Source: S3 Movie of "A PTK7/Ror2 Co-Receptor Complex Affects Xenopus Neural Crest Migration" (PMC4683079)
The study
The authors alter PTK7 and Ror2, two transmembrane proteins linked to Wnt signalling, in Xenopus embryos, then study neural crest cells in the embryo and in culture.

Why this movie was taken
It compares four treatments of cranial neural crest explants, cut from embryos and placed on fibronectin. Embryos were injected at the two-cell stage. Top left: control morpholino (MO). Top right: control MO plus Ror2 RNA. Bottom left: PTK7 MO, which knocks down PTK7. Bottom right: PTK7 MO plus Ror2 RNA. Green is membrane-targeted GFP, showing cell outlines; red is H2B-mCherry, marking nuclei. Live spinning disk microscopy; the clock runs from 0 to about 8 h 20 min over 162 frames, so about 3 min per frame on average (the methods give 60 s imaging intervals at 10x; the objective for this movie is not stated). Scale bar 100 µm.

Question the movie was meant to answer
How do the shape, movement and spatial arrangement of explanted neural crest cells compare over time between the four treatments?

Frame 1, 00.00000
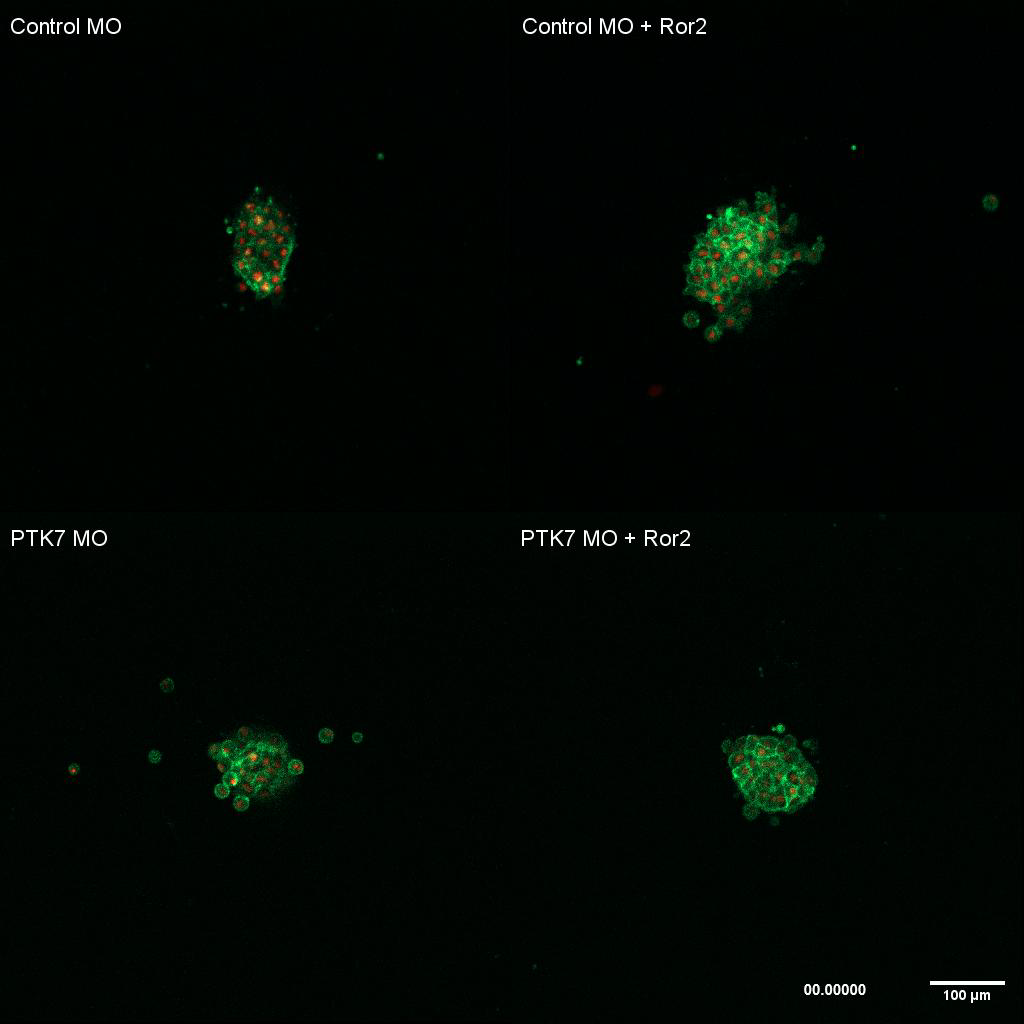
Cranial neural crest cells are held here as small cohesive clusters, cut from the embryo at a stage when they would soon leave the neural fold. On fibronectin such cells normally attach through integrins, flatten, extend lamellipodia, and spread as a sheet before dispersing. In other work on Xenopus crest, contact inhibition of locomotion helps drive this: touching cells collapse their protrusions at the contact and repolarise away, which depends on non-canonical Wnt/PCP signalling. PTK7 and Ror2 both act in Wnt pathways, so the experiment asks whether crest cells need PTK7 to spread and separate, and whether extra Ror2 can compensate for its loss or changes behaviour by itself.

All four explants are still compact, with H2B-mCherry nuclei packed closely and membrane-GFP outlining tightly apposed cells. The control cluster is a smooth-edged oval without obvious broad protrusions. The control plus Ror2 explant is larger, and some edge cells already project outward, so it may have started attaching earlier. Rounded cells sit at the margin of the PTK7-depleted cluster and a few lie free around it; these were probably shed during dissection or are poorly attached, rather than having migrated. The PTK7 MO plus Ror2 cluster is round, with mostly rounded marginal cells. Unequal starting sizes and attachment will matter when comparing later spread.

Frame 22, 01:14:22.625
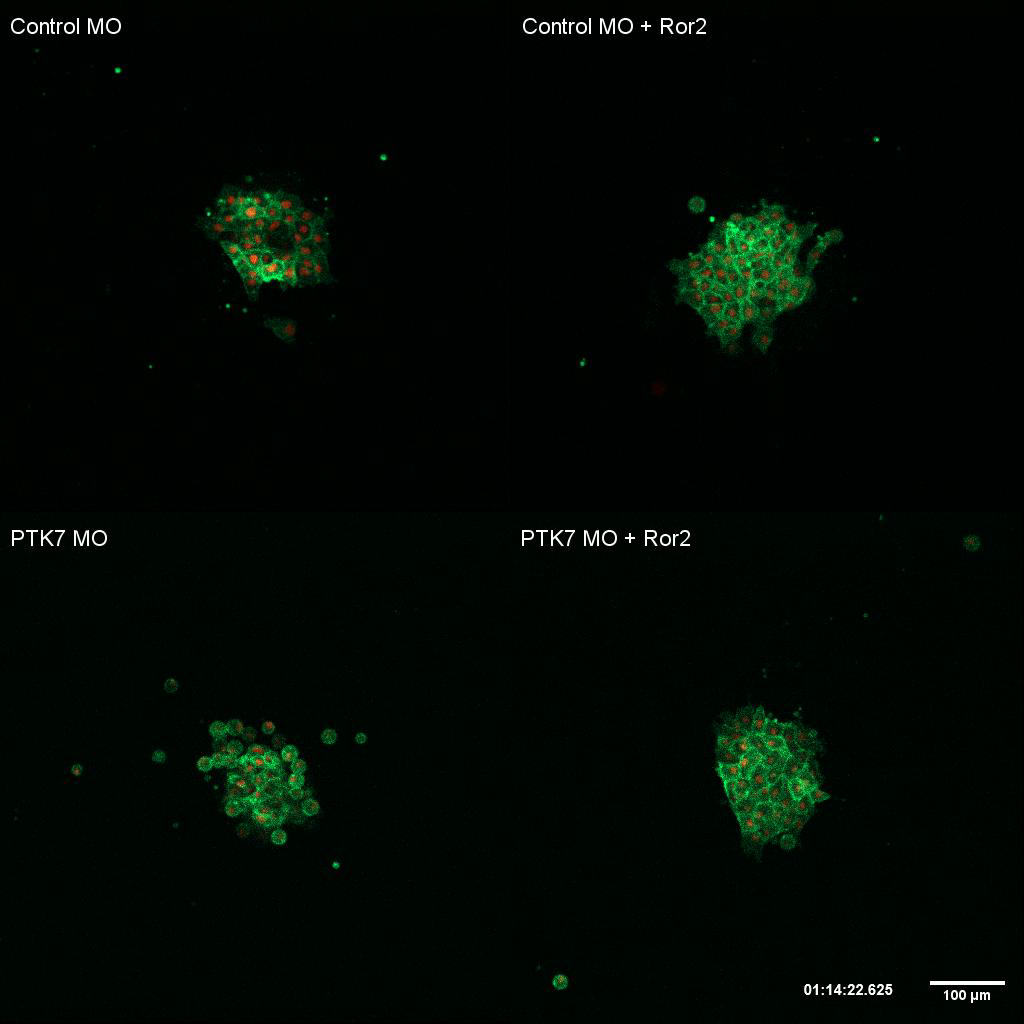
Three of the four explants are now flattening onto fibronectin, while the PTK7-depleted cells fail to do so. The control cluster has roughly doubled in width, its edge cells drawn into angular, pointed protrusions. A gap has opened inside it and one spread cell lies apart, so the sheet is beginning to loosen. This probably reflects integrin-based traction at the margin pulling on cell contacts that still hold elsewhere.

The control plus Ror2 cells also spread, and their rounded lower margin becomes pointed, but they stay in a tight sheet. PTK7 MO plus Ror2 cells take on an angular outline within about 12 min, then elongate, with protrusive edges.

In PTK7 MO alone, more cells round up around the margin, and the free ones barely move, supporting the idea that they were shed. Nuclei remain visible in many, so weak adhesion or protrusion is likelier than widespread death, though toxicity is not excluded. Ror2 thus appears to restore spreading, in this single explant.

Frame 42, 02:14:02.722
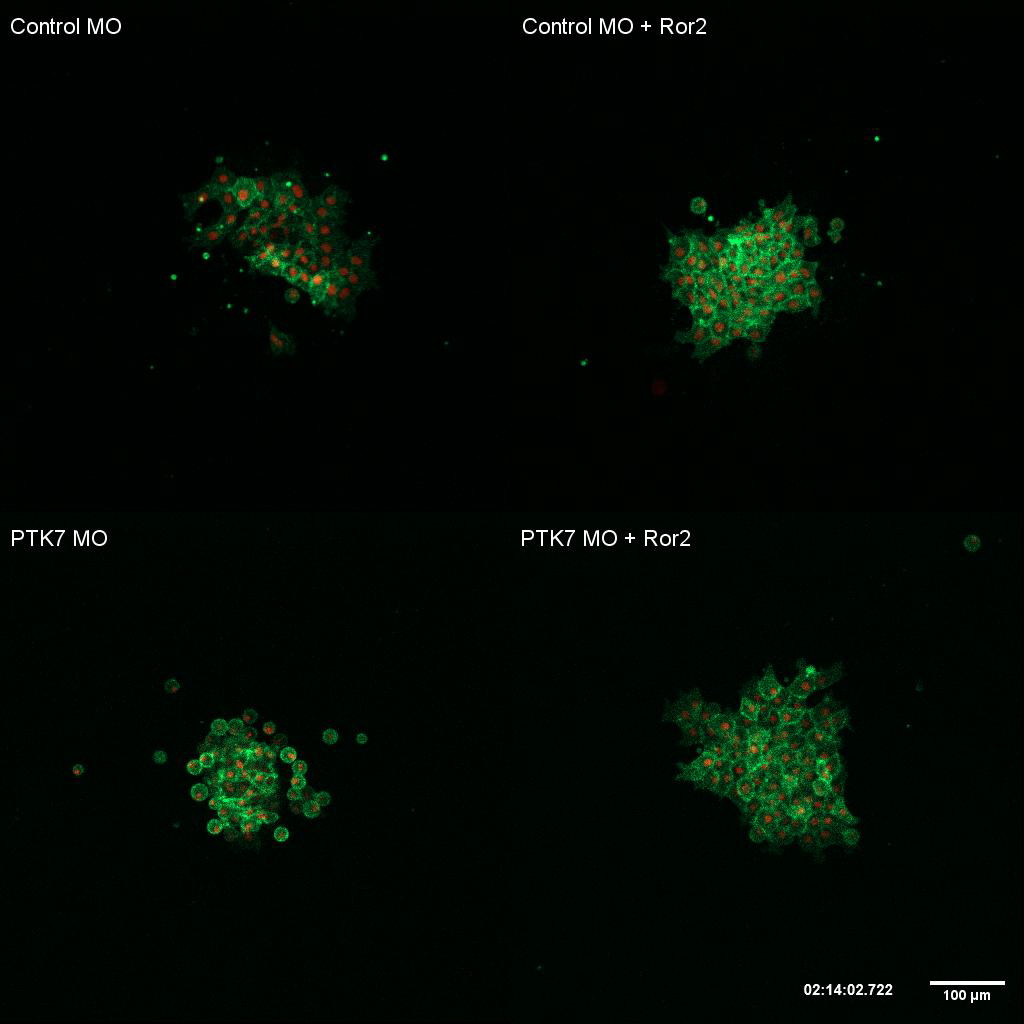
The rescued crest cells (PTK7 MO plus Ror2) now spread most strongly. Cells at one corner of the sheet extend broad lamellipodia first, over about 20 to 30 min, then neighbours follow into separate lobes, roughly doubling the sheet's footprint. More nuclei come into view, probably because a piled-up cluster is thinning to a monolayer. Most cells still touch. One cell at the opposite tip comes away and is then lost from view, more likely through poor adhesion than dispersal.

Control cells stretch into an elongated sheet with protrusions at both ends. The internal gap has largely closed while another opens near one end, so the earlier gap was a transient rearrangement rather than lasting loosening. Control plus Ror2 cells reshape their edges but gain little area, and an extended margin process gives way to rounded cells.

PTK7-depleted cells stay rounded around a compact core. Free cells keep their places, so they sit on the substrate without crawling, consistent with failed spreading or protrusion.

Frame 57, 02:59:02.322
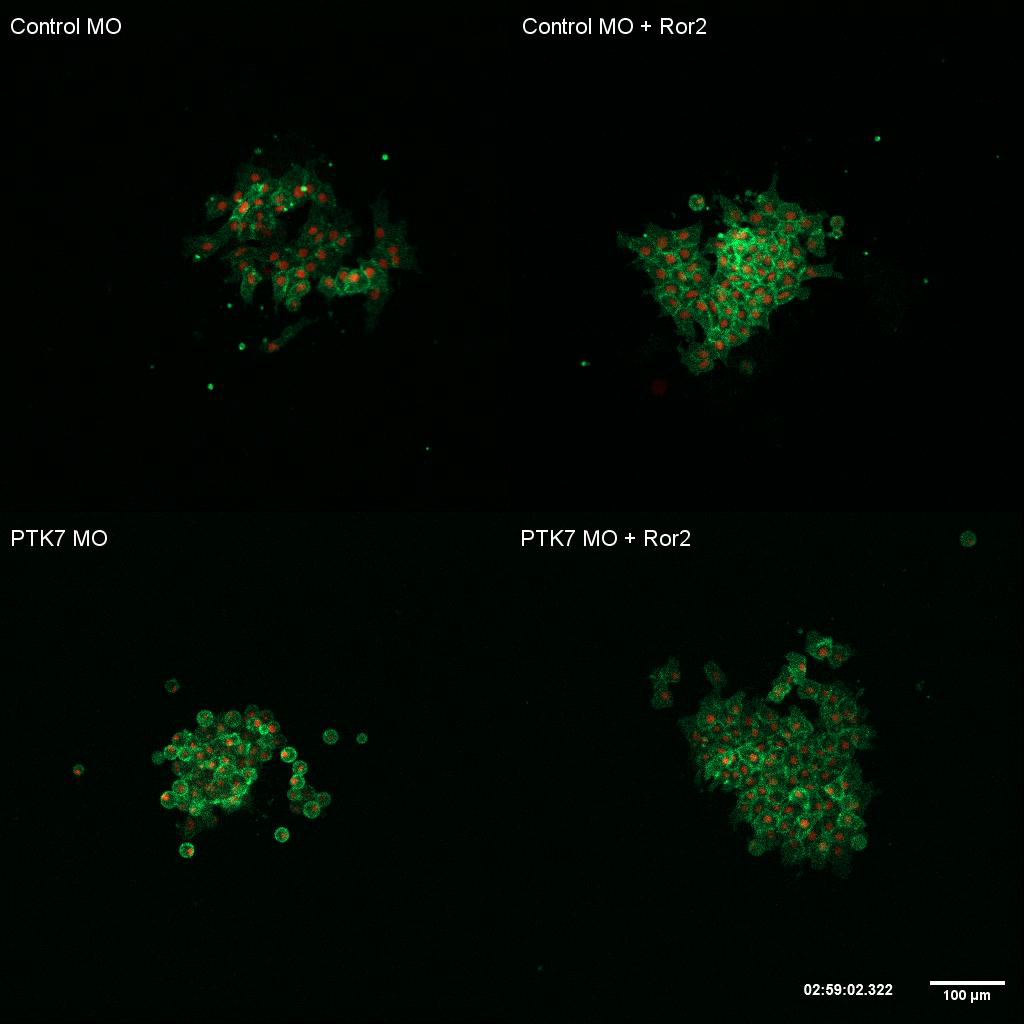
Control crest cells now begin to disperse. A notch opens between the upper and lower parts of the sheet from about 2:26 and deepens into an internal cleft by 2:59, while a group of elongated cells at one end pulls nearly free. The lone cell below stretches into a spindle. Traction from opposing protrusions is probably exceeding cell-cell adhesion; contact inhibition may contribute, but individual collisions cannot be resolved.

The rescued cells (PTK7 MO plus Ror2) follow, at first reversibly: one marginal cell is free by about 2:26 but touches the sheet again by about 2:50. From about 2:41 small groups and a single cell separate from the upper margin, some moving outward, while the main sheet stays cohesive. Restored spreading thus now extends to some separation. Control plus Ror2 cells spread later, one flank fanning out while a crowded core persists behind it.

PTK7-depleted cells stay mostly rounded, but the core shifts away from a stationary chain of shed cells, a thin process extends from its lower edge, and by 2:53 a faint flattened cell with its own nucleus shows there. This qualifies the earlier reading: a few cells do attach, without spreading the cluster.

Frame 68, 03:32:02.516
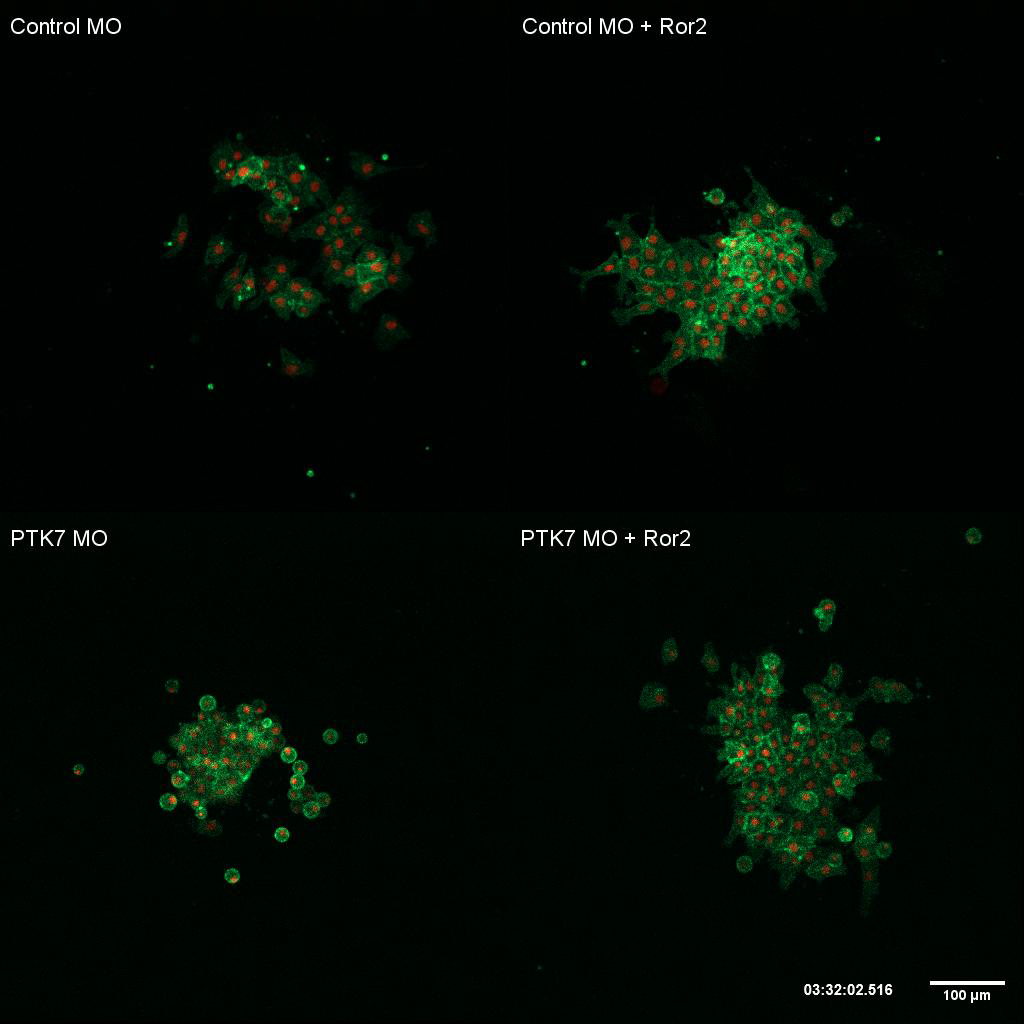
Control crest cells now break up into islands and single cells. The cleft becomes full gaps, and the elongated group at the outer edge stays joined until about 3:20, then separates within minutes into single cells heading different ways, one with a long thin process. The lone spindle shortens and crawls about 40 µm away. Such abrupt separation and divergence fits contact inhibition with traction, though simple contact failure could look similar.

The rescued cells (PTK7 MO plus Ror2) scatter more too: a detached pair splits at about 3:20, and small groups leave both flanks, yet most cells still touch. Some marginal cells are rounded, either dividing or loosely attached.

Control plus Ror2 cells keep advancing on one flank with long, pointed protrusions, but none clearly detach and the crowded core persists, so protrusion here is not matched by separation.

PTK7-depleted cells remain compact. One rounded free cell jumps about 45 µm in 6 min, too fast for crawling, so it was probably displaced passively; not all free cells are fixed, as earlier implied.

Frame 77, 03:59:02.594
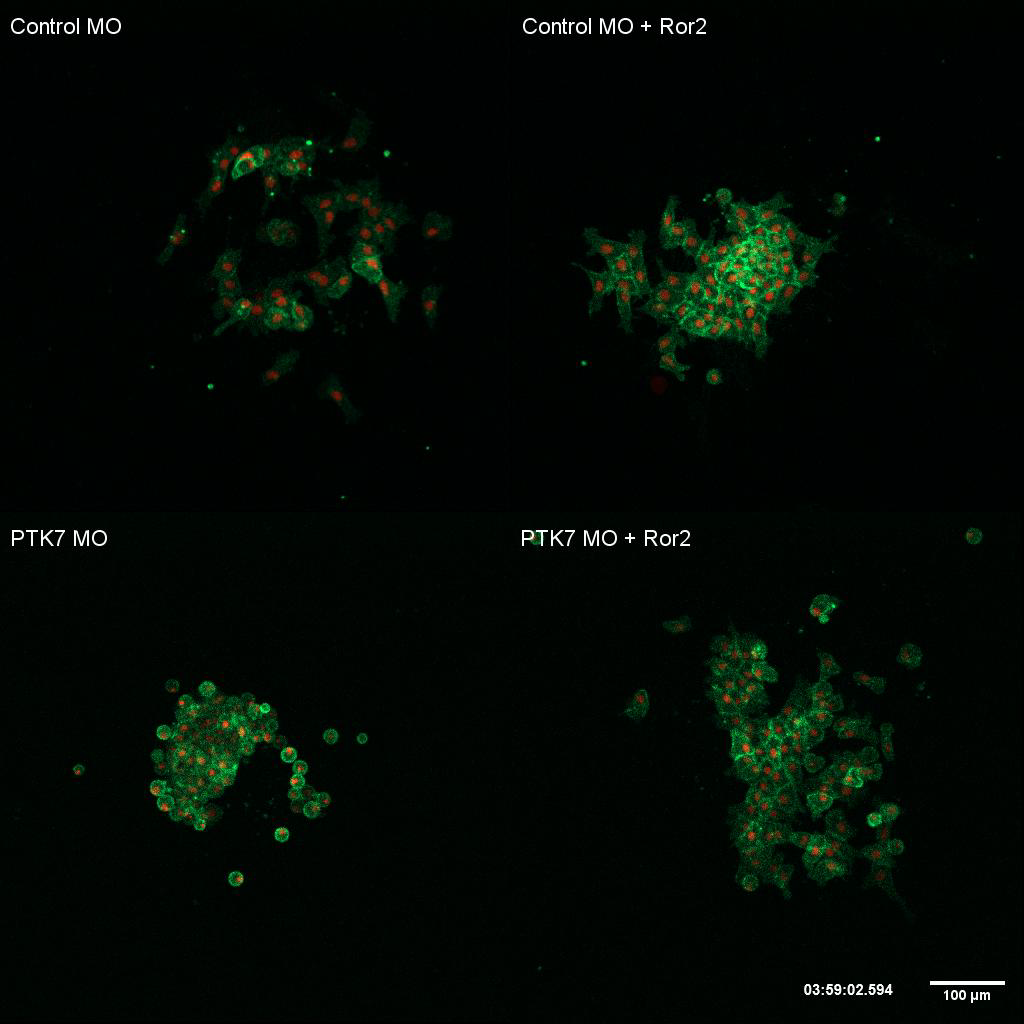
Control crest cells have gone from loosening to active dispersal. The islands draw apart around an almost emptied centre, and one freed cell crawls persistently away from its former neighbours, covering roughly 110 to 120 µm in 27 min. Such directed outward movement fits contact inhibition, with cells migrating into free space.

Control plus Ror2 cells now separate too. The advancing flank narrows to a neck by about 3:53 and is a detached island of several cells by 3:59. The crowded core still holds, so separation is delayed and collective rather than blocked, though the explant's larger size could contribute.

In the rescued sheet (PTK7 MO plus Ror2), clefts deepen in the last 10 min or so and carve one side into small islands. Cells within each still touch, so traction probably breaks only some contacts.

PTK7-depleted cells remain a compact mass lined by rounded cells. The flattened cell at its lower edge is still in place, partly hidden by rounded neighbours with its nucleus showing beside them. This one attachment is therefore sustained, yet it does not spread the cluster, as expected if most cells lack firm grip or broad protrusions.

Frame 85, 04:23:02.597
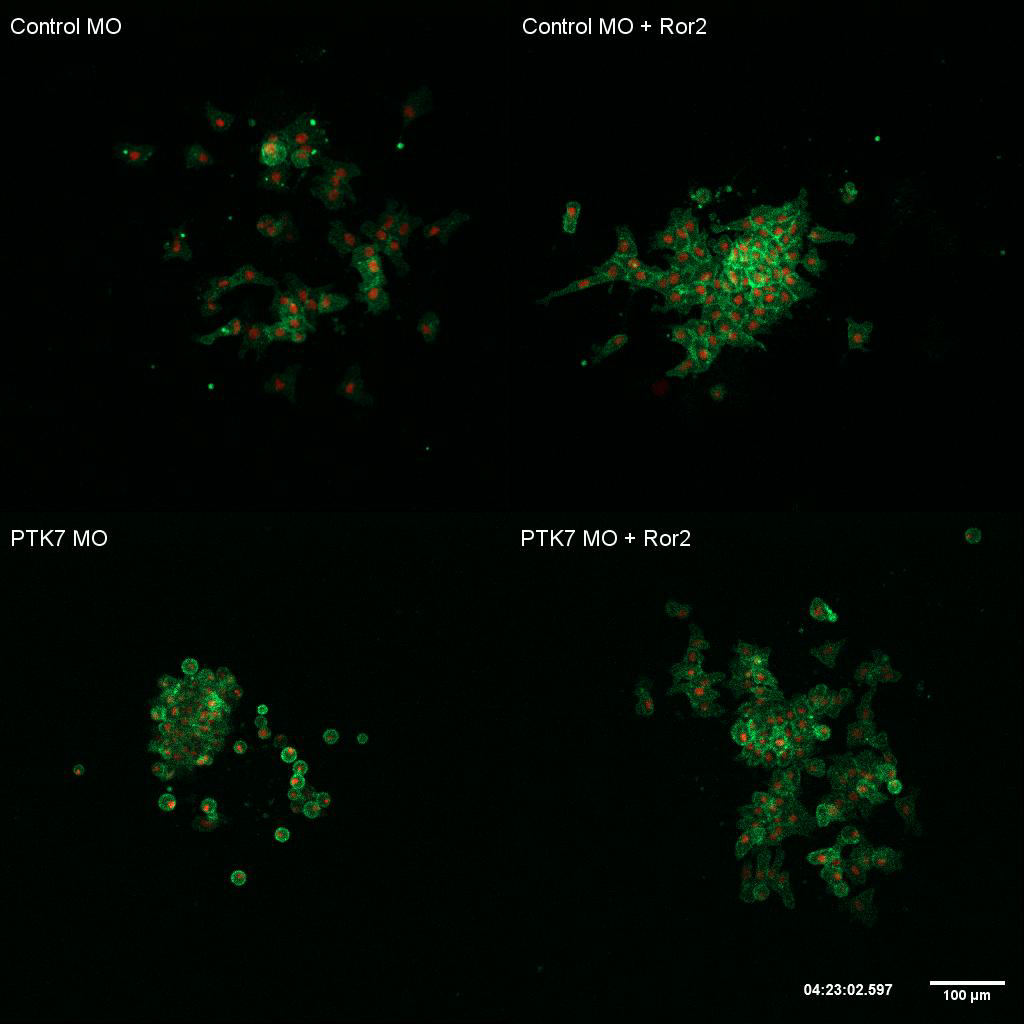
Control crest cells keep scattering from islands into single cells, and one collision can now be followed. A cell still joined to the outer island stretches to touch a free cell at about 4:08. The two form a long tether by 4:14, and by 4:20 the contact breaks and the island recoils. Such brief contact followed by withdrawal fits contact inhibition; in other work on Xenopus crest, tension builds across the contact and drives this separation (PMC5988567), so tension snapping the link may be part of the same response.

The island shed by the control plus Ror2 cells rejoins the sheet by about 4:08 to 4:11, so that separation was reversible. Single cells now leave several margins, and a leader extends a process of roughly 100 µm, yet the crowded core persists.

The rescued sheet (PTK7 MO plus Ror2) breaks into several islands. Its upper lobe splits from about 4:11, but cells within islands mostly remain joined.

The PTK7-depleted core becomes smaller and its centre shifts about 50 µm. Its lower part lets go between 4:20 and 4:23, leaving behind rounded marginal cells and the flattened cell, which stays spread on the substrate. Such a sudden retreat looks more like a loosely held mass pulling off its few anchors, or drifting, than like migration.

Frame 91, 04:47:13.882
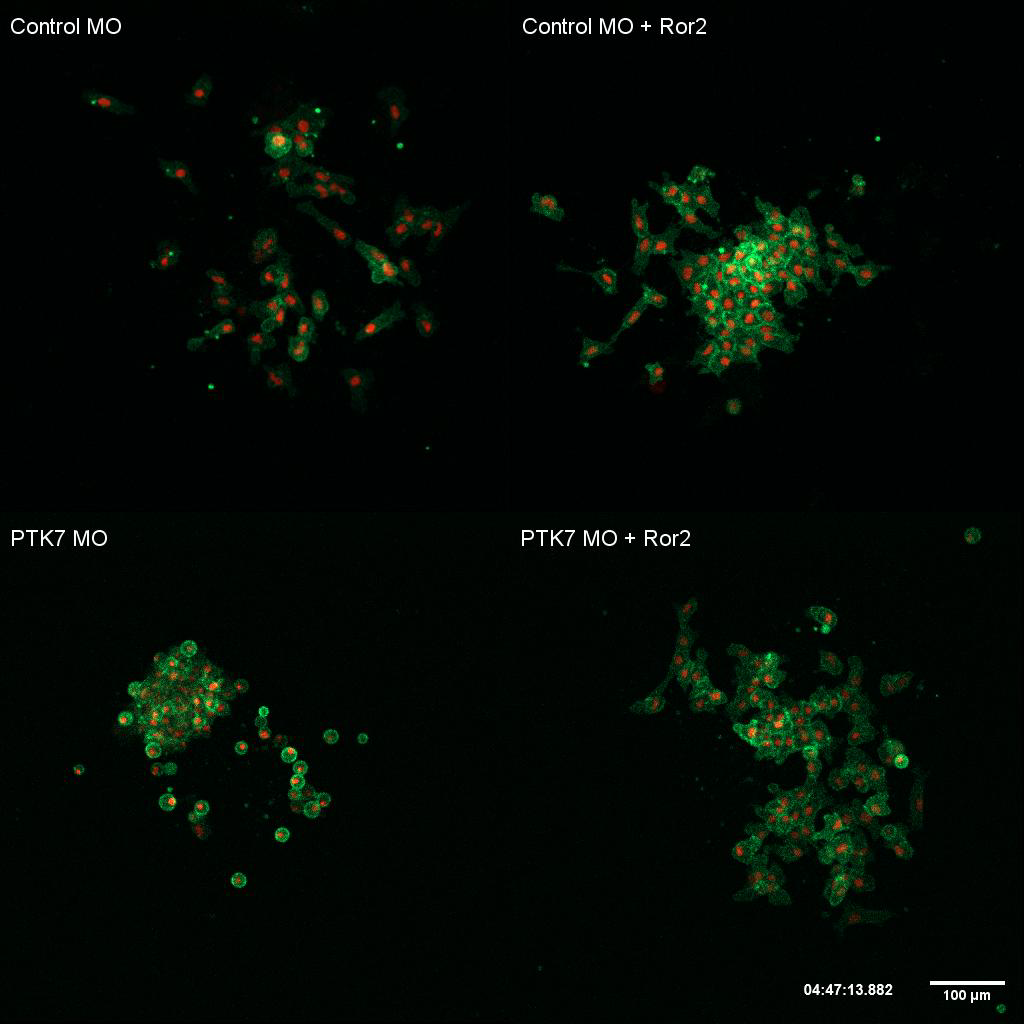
Scattering now catches up in the control plus Ror2 explant. The flank led by the long process holds until about 4:32, then its leader retracts and a cell drops off behind it. By 4:38 its link to the sheet has mostly broken, and by 4:47 it is spread-out single cells and pairs, while an upper lobe also separates. The core stays cohesive, so cells escape mainly from the edge, where there is free fibronectin to crawl on; extra Ror2 clearly does not prevent dispersal.

Control cells keep exploring: one outer cell travels about 80 µm in 24 min, and the outer island stretches into a strand before splitting. Cells of the lower arc, however, regroup, so contacts remain reversible.

In the rescued explant (PTK7 MO plus Ror2), formerly separate cells join an upper island to form a chain. These cells are motile, but probably hold or remake contacts more readily.

The PTK7-depleted core drifts another 30 µm or so as one body with rounded cells at its margin, supporting weak anchorage over migration. The flattened cell it left behind stays spread but hardly crawls.

